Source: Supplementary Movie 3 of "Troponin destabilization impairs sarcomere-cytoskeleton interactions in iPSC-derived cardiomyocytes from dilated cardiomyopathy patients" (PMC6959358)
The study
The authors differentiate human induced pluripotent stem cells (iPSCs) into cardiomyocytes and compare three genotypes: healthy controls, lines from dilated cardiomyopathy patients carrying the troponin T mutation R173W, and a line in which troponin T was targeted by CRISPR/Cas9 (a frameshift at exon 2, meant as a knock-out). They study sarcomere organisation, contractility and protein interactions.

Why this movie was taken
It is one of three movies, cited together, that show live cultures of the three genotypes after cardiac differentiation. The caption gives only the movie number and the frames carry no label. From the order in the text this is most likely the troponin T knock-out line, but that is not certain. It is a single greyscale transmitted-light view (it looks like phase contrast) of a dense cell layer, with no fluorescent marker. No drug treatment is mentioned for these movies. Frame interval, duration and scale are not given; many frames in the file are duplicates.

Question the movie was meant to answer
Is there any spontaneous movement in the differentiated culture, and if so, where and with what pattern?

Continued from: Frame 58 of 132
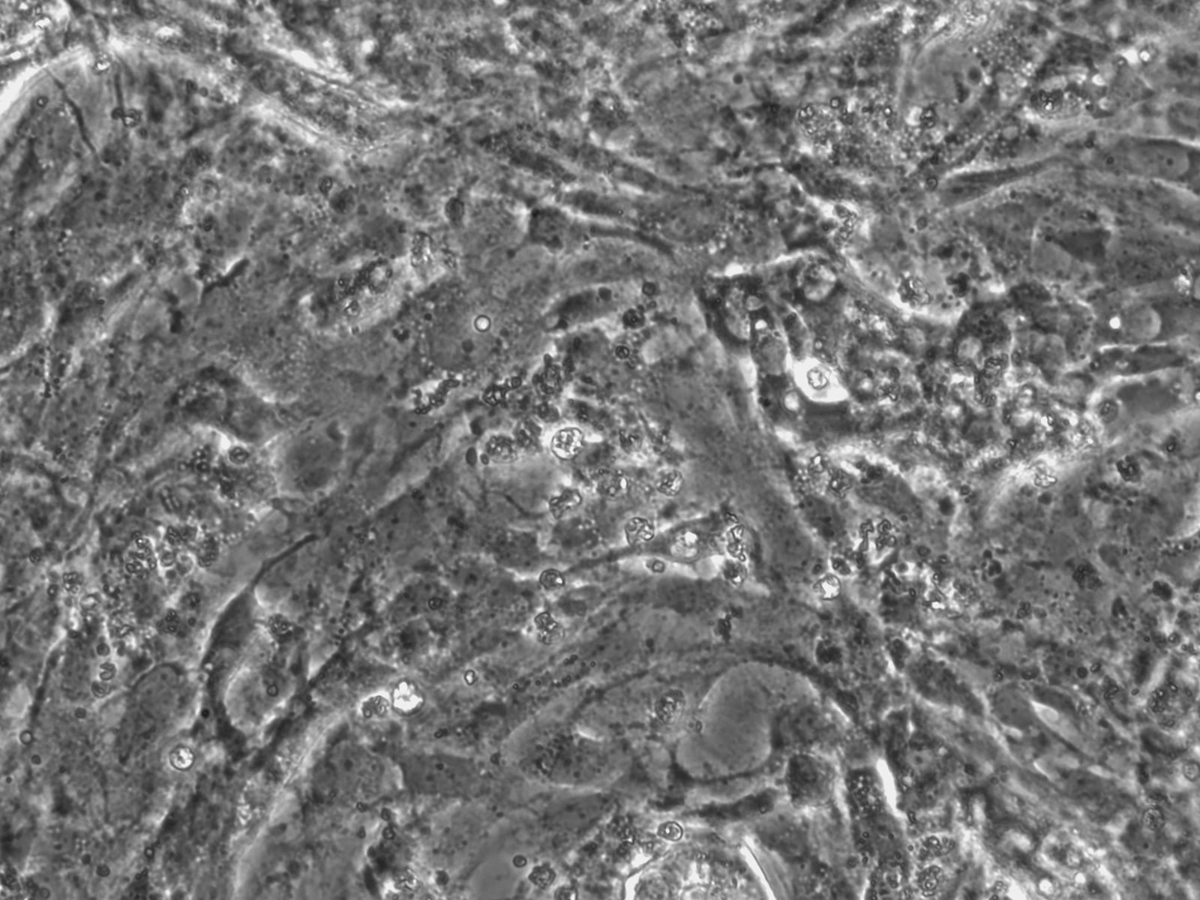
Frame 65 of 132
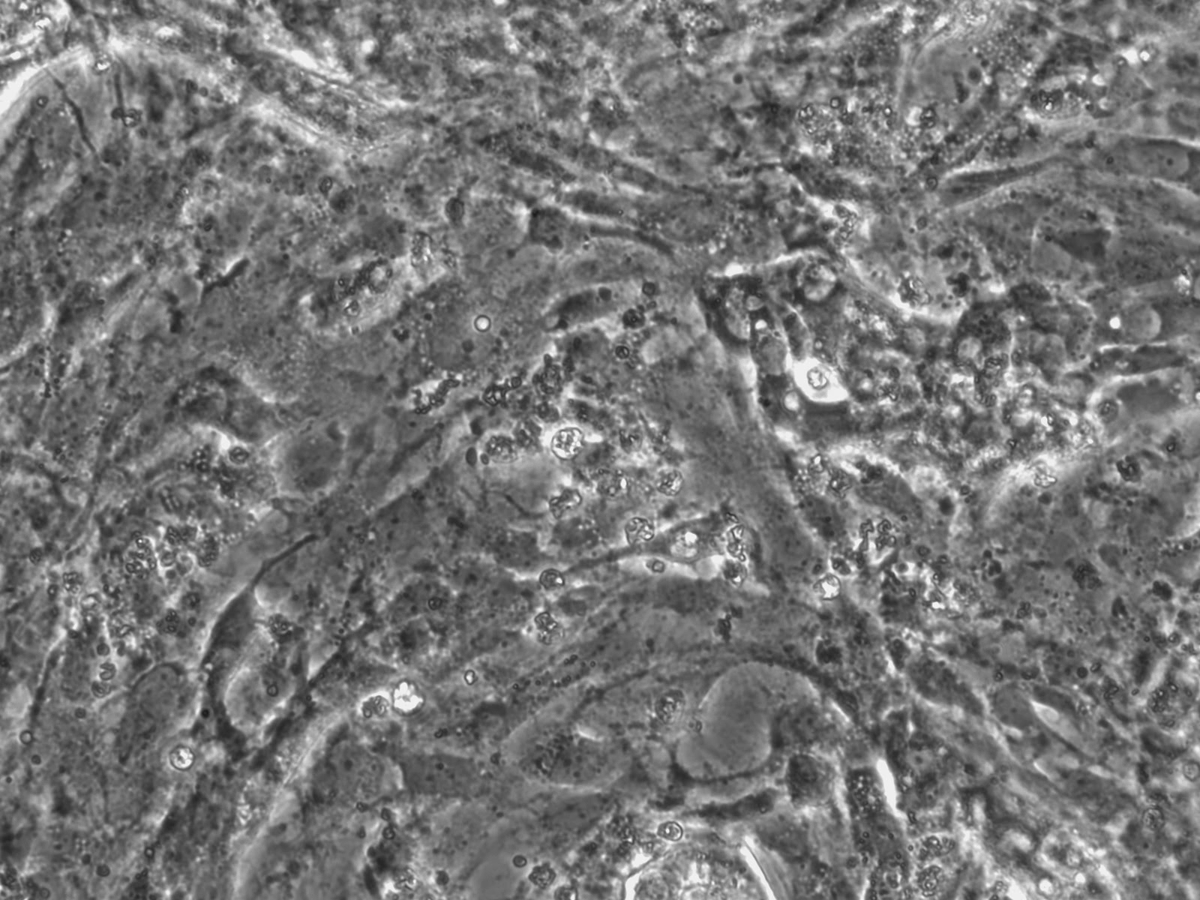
The cells remain mechanically quiet about halfway through the file. The spread cells, the dark tapering process and the granular clusters beside it hold their shapes and spacing in the one new view this interval brings, with no pull passed between neighbours. The refractile body has moved a little farther in the direction it took by frame 58, by one to two hundredths of its width, while its partner stays fixed. Two views cannot show whether it swings back between them, but a beating cell below should have displaced the partner and the cells around it as well, so slow settling or rocking of a loosely attached, probably dying cell fits better.

The layer is also holding any resting tension steadily, since no cell edge relaxes or retracts. Such tension can come from non-muscle actomyosin in spread cells, which does not depend on troponin, so an intact, stationary sheet does not tell us whether sarcomeres here can be activated.

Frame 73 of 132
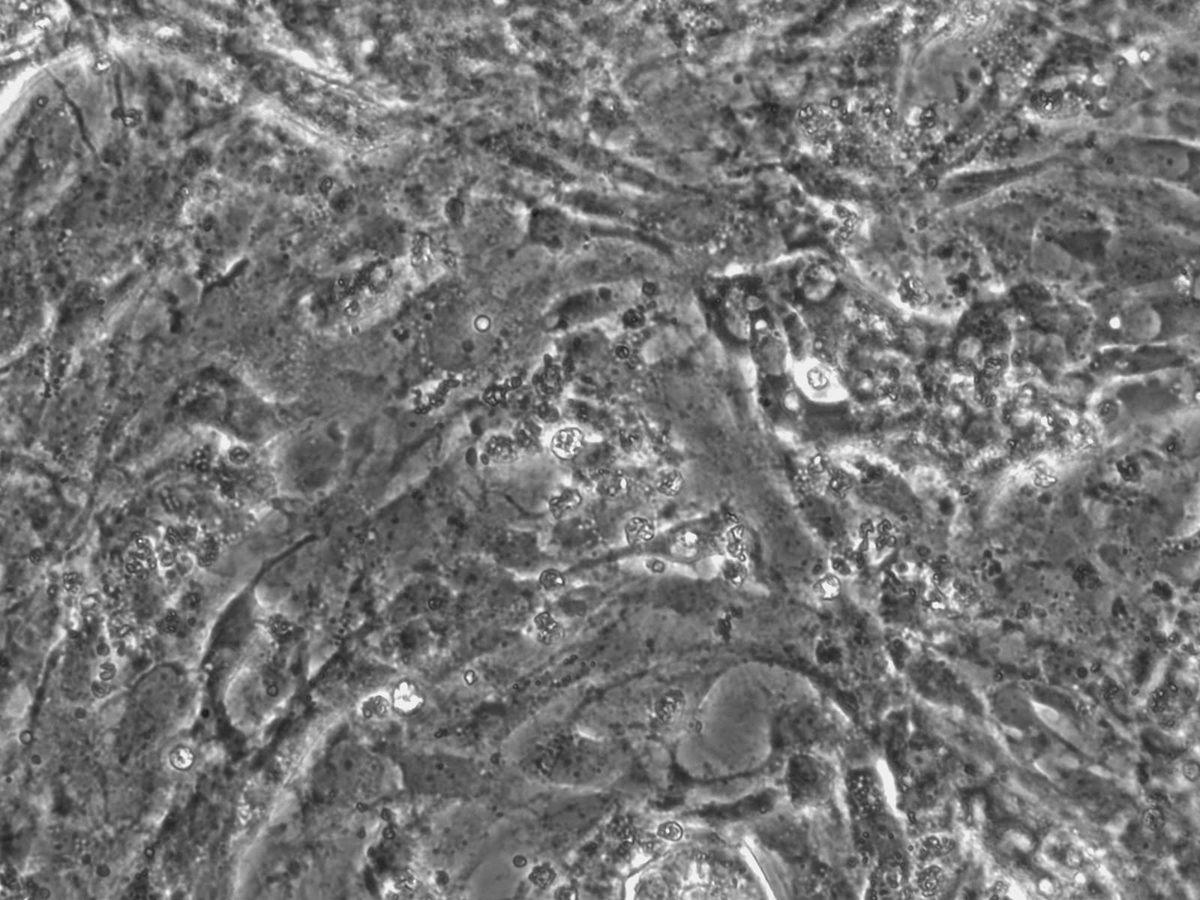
The cells add no new evidence here, because this view repeats the exposure first shown at frame 65. The smooth, spread cell, the bundle arching over it, the elongated cells beside the granular clusters and the displaced refractile body all match it for that reason. Their stillness cannot be read as a longer rest, nor does it show that the body has come to rest.

If this is the troponin T-targeted line, the quiet seen so far would match other work. Mouse embryos without cardiac troponin T form looped but noncontractile hearts with severely disorganized sarcomeres (PMC2441440), and in zebrafish tnnt2a mutants a calcium wave still crosses the arrested heart (PMC6918781). The match is only suggestive, because these frames report neither calcium nor cell identity, and so few distinct views could still miss a slow rhythm.

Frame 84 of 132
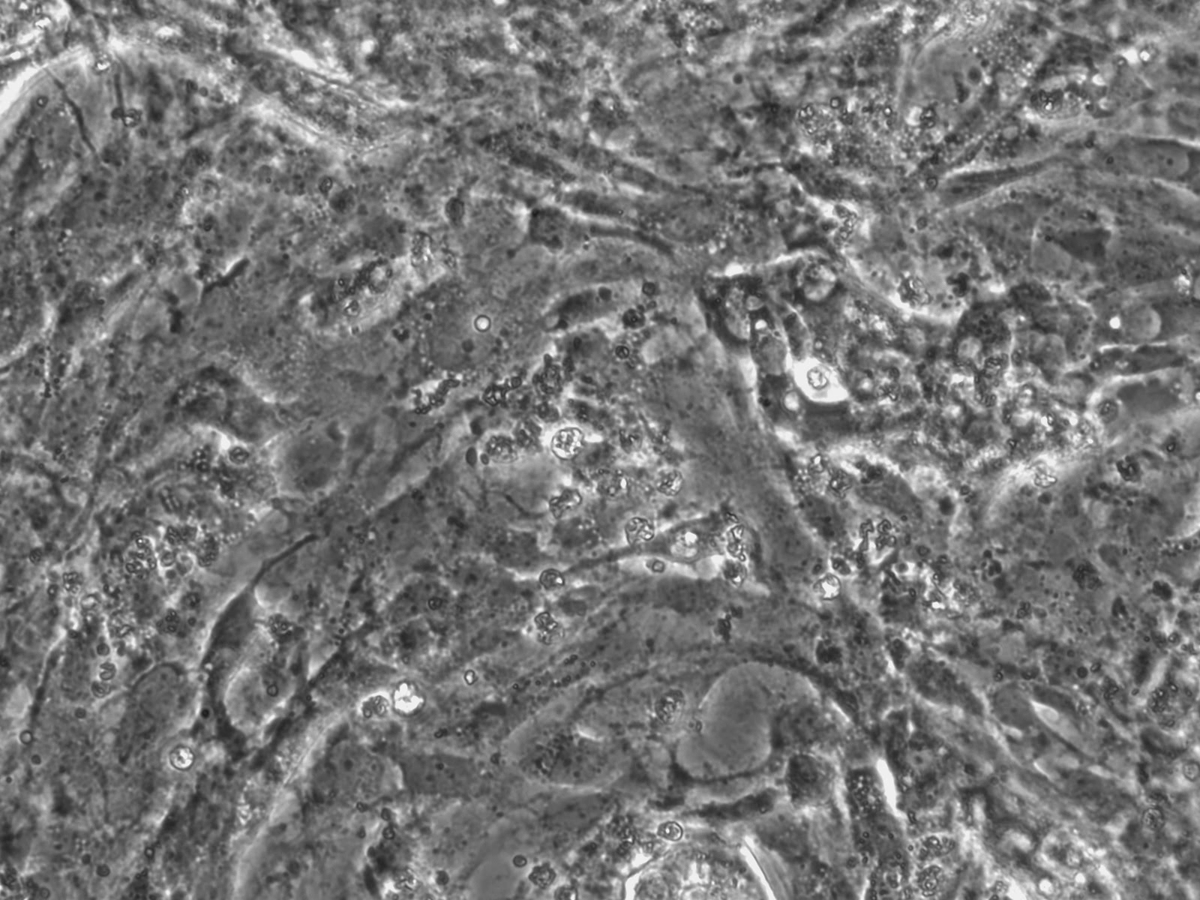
The cells still show no contraction, and the slender process loaded with refractile bodies, beside the bright, apparently thin part of the layer, is a useful place to check. Stretched between its neighbours, it should bend, slacken or slide if either end were pulled, yet it and its attached bodies keep their shape and spacing. The arched bundle and smooth, spread cell below it are equally still, so no visible tug reaches this part of the layer.

The loose refractile body makes a shift at least as large as any earlier one. It has moved a further three to four hundredths of its width in the direction it took at frames 58 and 65 and has turned by a few degrees, while its partner stays fixed. Because the cells beneath it did not move, the body is probably still rocking or slowly working loose, pushed by thermal motion or the medium.

The views now agree on mechanical quiet at several independent places, but not on its cause. Failed thin-filament activation, absent excitation, few cardiomyocytes or beats missed between distinct views all remain possible.

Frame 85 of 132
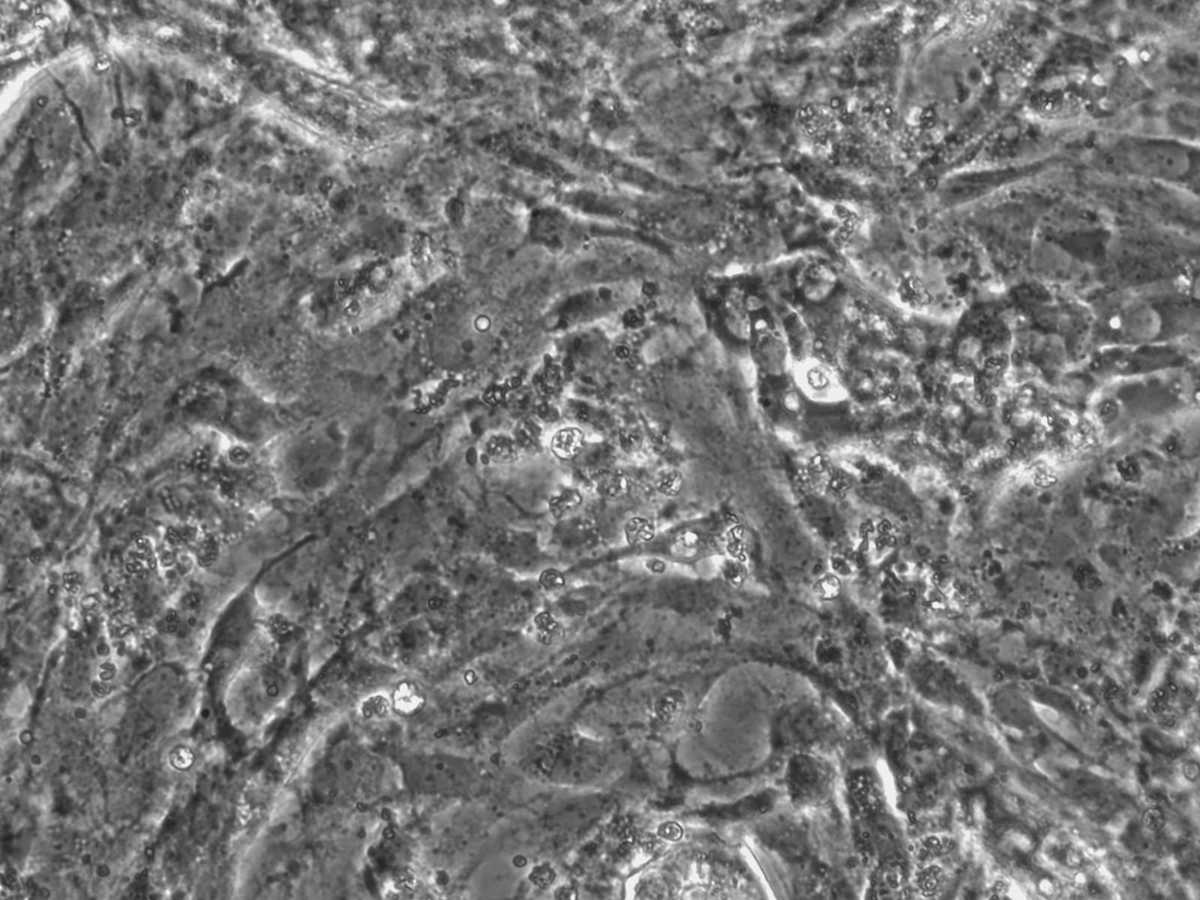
The cells cannot be judged across this single-frame step, because it repeats the exposure of frame 84. The dark granule-filled cell, the bright rounded cell in its gap, the clusters below and the loose refractile body match for that reason, so the view neither extends the quiet nor shows that the body's rocking has stopped.

The thick, granular area beside the elongated bundles is still worth checking, because in other iPSC-cardiomyocyte cultures beating cells often gather in dense patches or ridges that pull on the thinner layer around them. In the distinct views so far this area holds its shape, although nothing in the image identifies its cells as cardiomyocytes, and granular mounds can also be stressed or dying cells.

Failed thin-filament activation is therefore no more likely now than a resting pause, absent excitation or few cardiomyocytes.

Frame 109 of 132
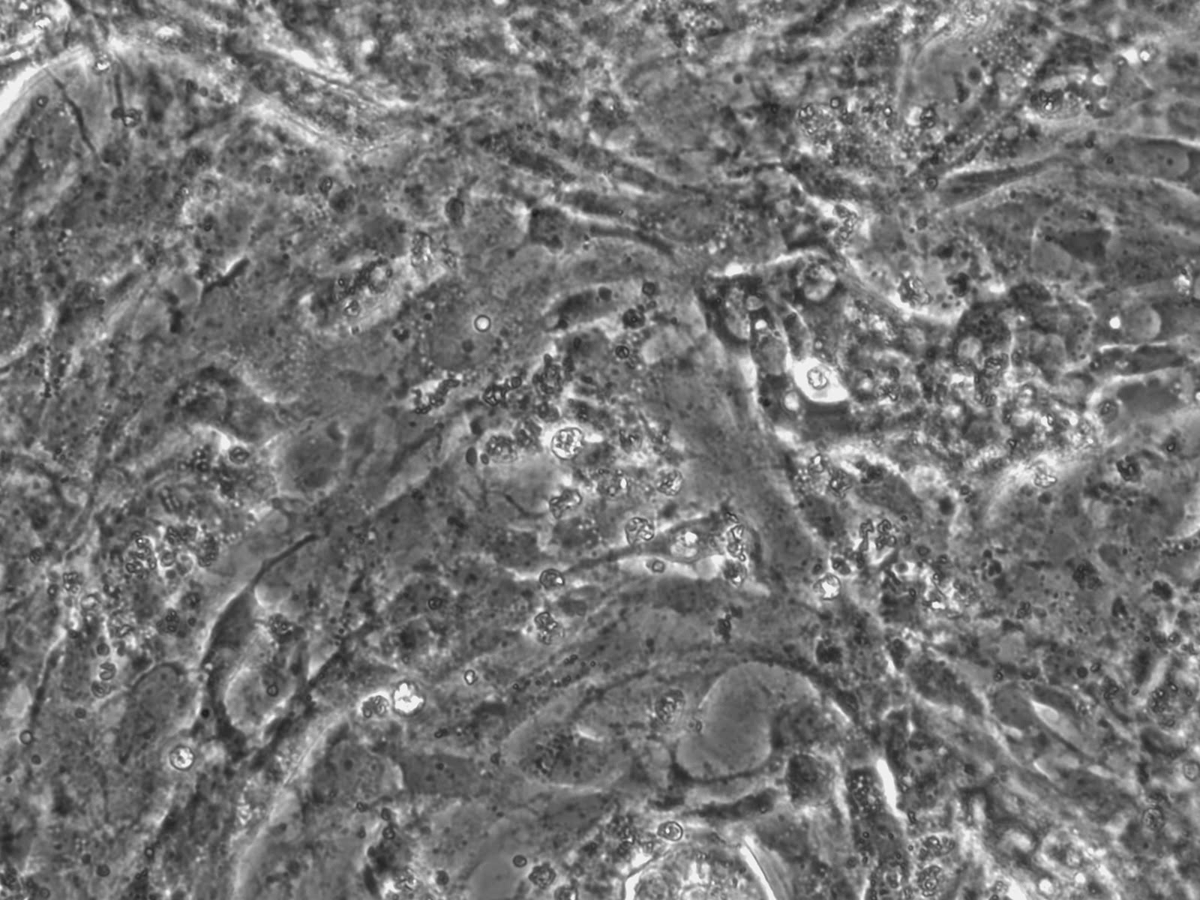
The cells give no new evidence over this longer interval, because the file goes on repeating the exposure first shown at frame 84. The rounded, smooth-looking cell beside the granular cluster, the vesicle-filled cell above it, the dark tapering process and the loose refractile body are unchanged for that reason. This is a held picture rather than a quiet culture watched for longer, and it says nothing further about a slow beat.

If troponin T is disrupted here, stillness in the earlier, distinct views need not mean that myosin is inactive. In reconstituted filaments, actin and tropomyosin without troponin lose their calcium switch, and myosin can still engage. Any surviving sarcomeres could therefore hold steady tension without twitching, or could be too disorganised to pull, as in mouse embryos without cardiac troponin T (PMC2441440). Motion alone cannot tell these apart, nor exclude absent excitation or scarce cardiomyocytes.

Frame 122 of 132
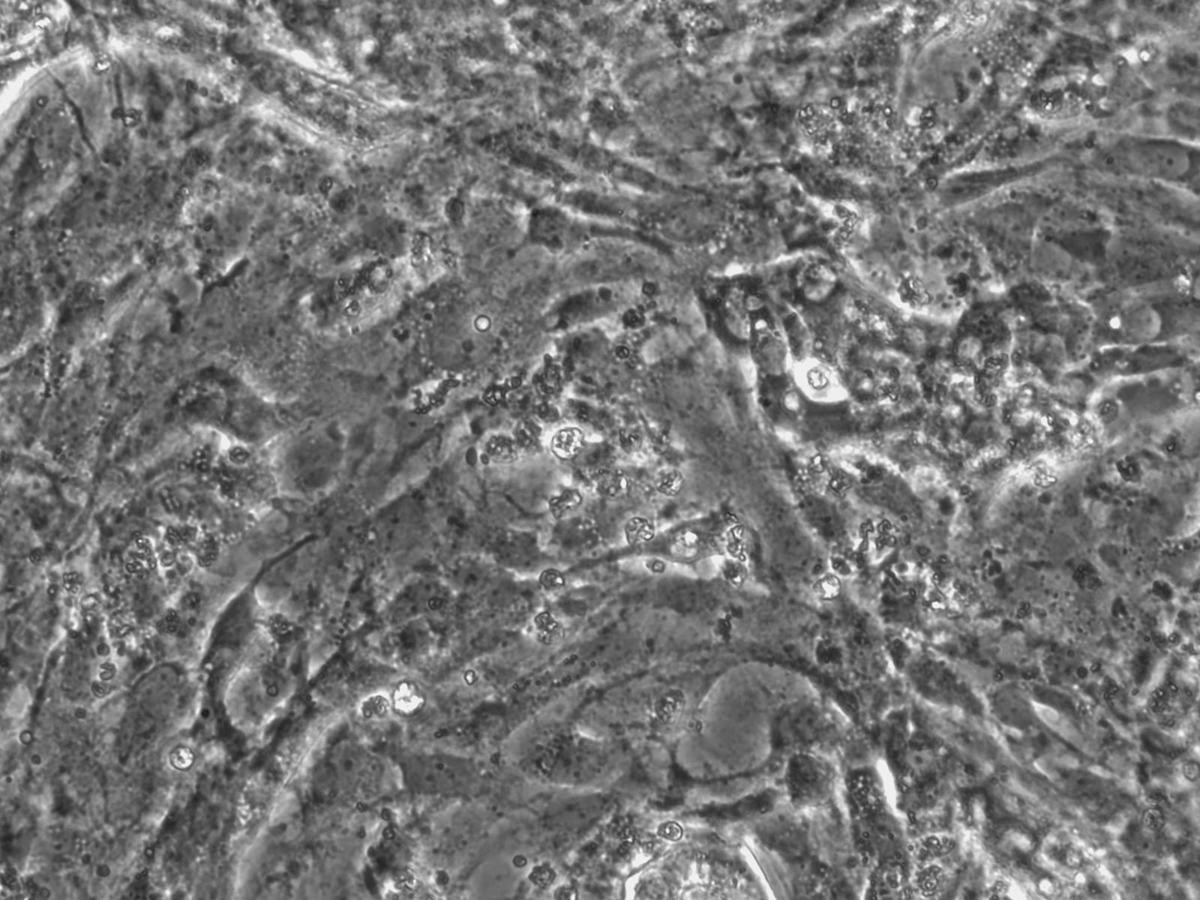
The cells are shown no further as the movie nears its end: the view is still the exposure of frame 84. The broad, smooth band of spread cytoplasm between the granular clusters, the slender process ending beside it and the arched bundle below match that view because it is repeated, so the final third of the file cannot test for a contraction or show whether the loose refractile body kept rocking.

The evidence therefore rests on the few distinct views up to frame 84. In those, a strong contraction along this connected stretch should have strained the band or bent the process, and neither differs. A weak or isolated cardiomyocyte held by a stiff layer of non-muscle cells could still shorten too little to see. The movie so far argues against obvious, coordinated beating, but not against feeble local contraction. Loss of troponin T function remains a plausible cause of the quiet, alongside missing excitation, scarce cardiomyocytes or unsampled beats.

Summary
In beating cardiomyocytes, calcium released during each action potential binds troponin C. Troponin T, holding the complex on tropomyosin, helps turn that signal into access of myosin to actin. Gap junctions synchronise neighbours, and adhesions carry their pull through the layer.

This confluent mix of spread cells, elongated bundles and granular clusters showed no such contraction. The evidence is thinner than 132 frames suggests: there are about eight distinct exposures, frame 37 repeats the opening one, and the last new view is frame 84, held to the end. Real times are unknown. In those views the cells held their outlines and spacing, so any resting tension looked steady. Only a loosely attached refractile body, probably a dying cell or debris, clearly moved. It swung one way by frame 28 and back by frame 32, then lay displaced the other way at frames 58, 65 and 84, across about a tenth of its width in all. Because its partner and the cells below stayed still, this was probably passive rocking. If troponin T is disrupted here, failed thin-filament activation could explain the quiet, but the movie cannot show that cause.

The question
The movie answers the question partly. I saw no spontaneous contraction and no rhythm or travelling pull: the spread cells, arched bundle and granular clusters match across frames 1, 5, 13, 28, 32, 58, 65 and 84. Frames 85 to 132 add nothing. The only clear movement is the rocking of one refractile body. It does move out and back, but alone.

The two companion movies show what beating looks like in this study. Nearly the whole field of each shifts and returns, about every 24 to 25 frames in one and every 18 in the other. Viewed only at the frame positions where this file changes, both would still have revealed their beats. This argues against obvious, coordinated beating here, provided the files share a frame rate, which is not known. It does not exclude weak local twitches, a slow rhythm or beats between distinct views. Nor does it show whether calcium still cycles, whether cardiomyocytes are plentiful, or whether troponin T is responsible, since the genotype is inferred.

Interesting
First, the refractile body rocks to one side and then the other, turning by a few degrees, while its partner stays fixed. It may be a dying cell losing adhesion, or debris pushed by the medium. I am fairly confident that the motion is passive, but unsure what the body is or how fast it moves, since the opening exposure recurs at frame 37 and leaves the order of views there uncertain. Annexin V and a membrane-impermeant dye, with time-stamped imaging before and after stopping flow, would test this.

Second, elongated cells arch around a smooth, spread cell. The alignment is clear, but the cell types are not. Non-muscle cells could stiffen the layer and hide weak contractions. Staining for alpha-actinin and vimentin, then traction microscopy of purified cardiomyocytes on soft gels, would test that. Calcium imaging would show whether excitation persists, as it does in arrested zebrafish tnnt2a-mutant hearts (PMC6918781).

Third, vesicle-rich clusters are common between smoother cells. They could be stressed cells, lipid stores or debris left from differentiation; my confidence in any one is low. Lipid, lysosome and caspase stains, compared across genotypes at matched ages, would separate these and show whether any link to troponin T exists.

